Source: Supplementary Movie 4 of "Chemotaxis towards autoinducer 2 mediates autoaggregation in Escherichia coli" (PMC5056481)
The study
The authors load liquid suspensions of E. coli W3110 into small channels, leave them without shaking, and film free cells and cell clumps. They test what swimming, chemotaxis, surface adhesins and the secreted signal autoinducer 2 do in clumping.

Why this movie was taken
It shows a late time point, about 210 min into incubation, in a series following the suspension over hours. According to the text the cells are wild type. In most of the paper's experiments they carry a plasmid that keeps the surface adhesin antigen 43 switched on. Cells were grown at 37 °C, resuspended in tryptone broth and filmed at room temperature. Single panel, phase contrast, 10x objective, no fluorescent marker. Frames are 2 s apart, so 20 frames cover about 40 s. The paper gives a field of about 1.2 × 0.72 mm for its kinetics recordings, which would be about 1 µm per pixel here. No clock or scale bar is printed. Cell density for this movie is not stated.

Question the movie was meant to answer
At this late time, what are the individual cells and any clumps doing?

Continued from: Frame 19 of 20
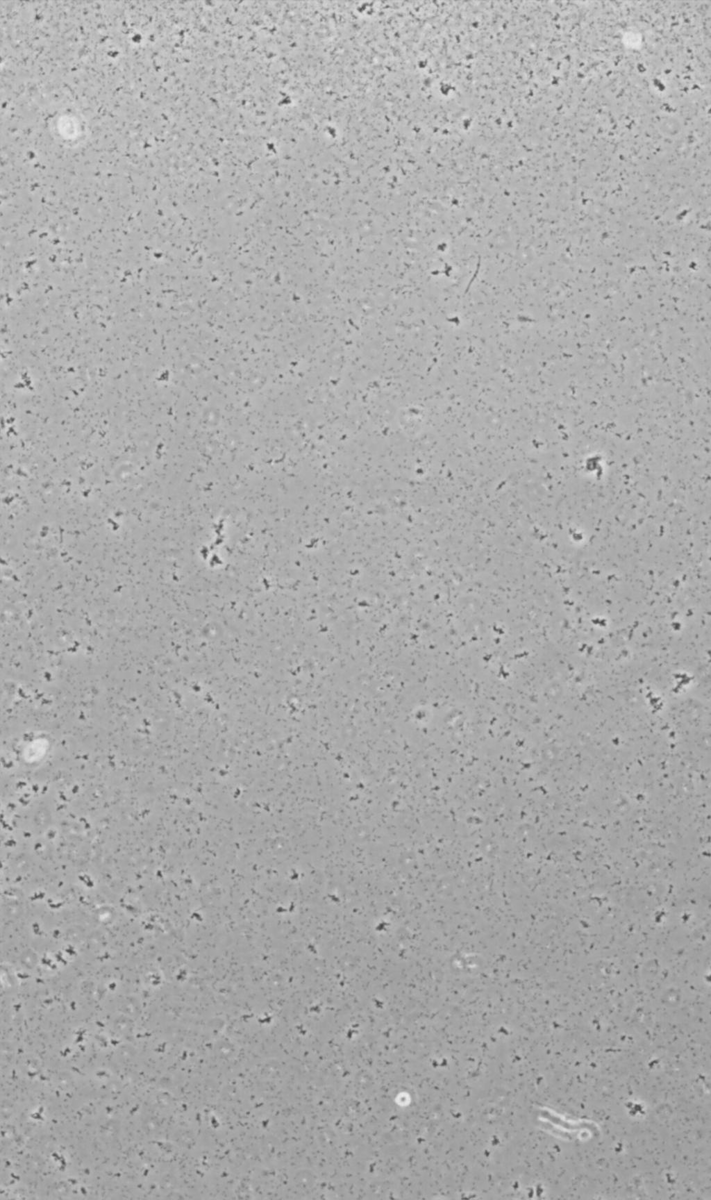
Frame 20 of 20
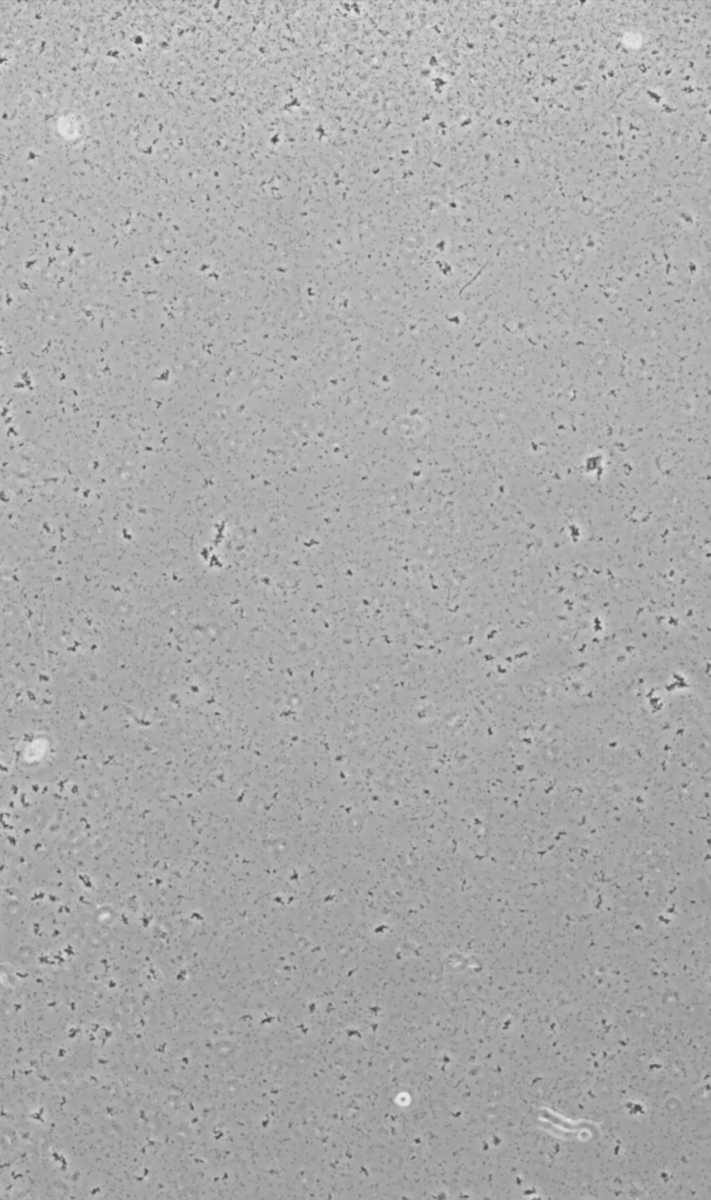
The three clumps left of centre remain near one another in a loose group about 45 µm long, but they have not fused. The lower two are again about 4 µm apart after their brief contact, and the upper one lies about 10 µm from both, so capture is possible but unproven; flexible links or differences in depth would look alike. Near the right edge, the branched clump turns, and its gap to the neighbour narrows to about 12 µm, an encounter still without joining.

The compact clump just below the largest one darkens again, confirming that it had left focus. The one beneath it swings another quarter turn intact, and the loose group beside it still fails to pack.

Over about 40 s, then, the cells probably remain motile and their clumps cohesive. Bodies larger than about 30 µm² rise from about 100 to about 165 while the smallest bodies fall by about a sixth. In-focus dark area also grows by over a tenth, so arrival from other depths, perhaps by settling, contributes alongside probable joining. The largest clump draws no visible crowd. Nothing here reports autoinducer 2, so whether attraction is weaker than earlier cannot be tested.

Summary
In this system, swimming brings *E. coli* cells together, adhesins such as antigen 43 can hold them after contact, and attraction to secreted autoinducer 2 can add recruits, as known from other work (PMC8632791, PMC5812939). About 210 min into incubation, the population was mostly dispersed, with many cell-sized bodies among small clumps. Those bodies reshuffled too fast for Brownian motion and without a common direction, so the cells were probably still swimming. Small clumps turned and moved in depth throughout, probably driven by attached swimmers or very local stirring. A chain that seemed to form by 14 s came apart as one clump probably moved past another, which stayed put. From 22 to 30 s, one clump travelled about 20–25 µm to a nearly still neighbour; they merged briefly at 34 s, then showed a gap of about 4–6 µm again, with an irregular clump about 10 µm away. Over the whole field, bodies larger than about 30 µm² rose steadily from about 100 to about 165, while the smallest bodies fell by about a sixth. The largest clump kept its place and gathered no visible crowd.

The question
The movie answers partly. Individual cells are mostly free and probably motile (frames 1–4). Most clumps are small, mobile and cohesive, turning without breaking up (frames 8–20). The clumps that were followed met without proven lasting capture (frames 8–12 and 14–20), yet larger bodies became more numerous at this focal level (frames 1–20). Fewer small bodies fits joining; a total dark area over a tenth larger shows that cells or clumps also came into focus, perhaps by settling. The largest clump stays without visible recruitment. The study's separate wild-type movie at 80 min has about 550 bodies larger than 30 µm² in a field of the same pixel size, against 100–165 here, so aggregation looks much weaker at 210 min. These are different recordings, so this movie cannot show whether aggregates dispersed, settled elsewhere or were remixed before filming, nor whether autoinducer 2, energy, adhesin level or cell density sets this state. Those need one field followed from 80 to 210 min, other depths and mutants.

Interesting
1. Some clumps swing about a quarter turn in 2 s (frames 8–20), and neighbouring clumps within about 40 µm move independently of each other. Attached cells may still rotate their flagella, making clumps mobile collectors. I am fairly confident of active driving, and shared flow on larger scales is unlikely. Clumps of non-flagellated cells, with and without free swimmers, would separate attached propulsion from close-range stirring.

2. Larger bodies become more numerous within 40 s (frames 1–20), whereas their number is flat over the 40 s of the 80 min movie. Suspended cells may be clumping again, or clumps may be settling into focus after recent handling. I am confident of the rise but not of its cause. Three-dimensional imaging over minutes, with and without antigen 43, would separate joining from settling.

3. One filamentous cell, roughly 25–50 µm in apparent length, turns and bends while drifting only about 35 µm in 38 s (frames 1–20). It may be a division-arrested cell that swims poorly; the drift makes firm tethering less likely. I am fairly confident of the filament but not of the cause. Membrane and DNA stains, plus FtsZ and SOS reporters, would help.

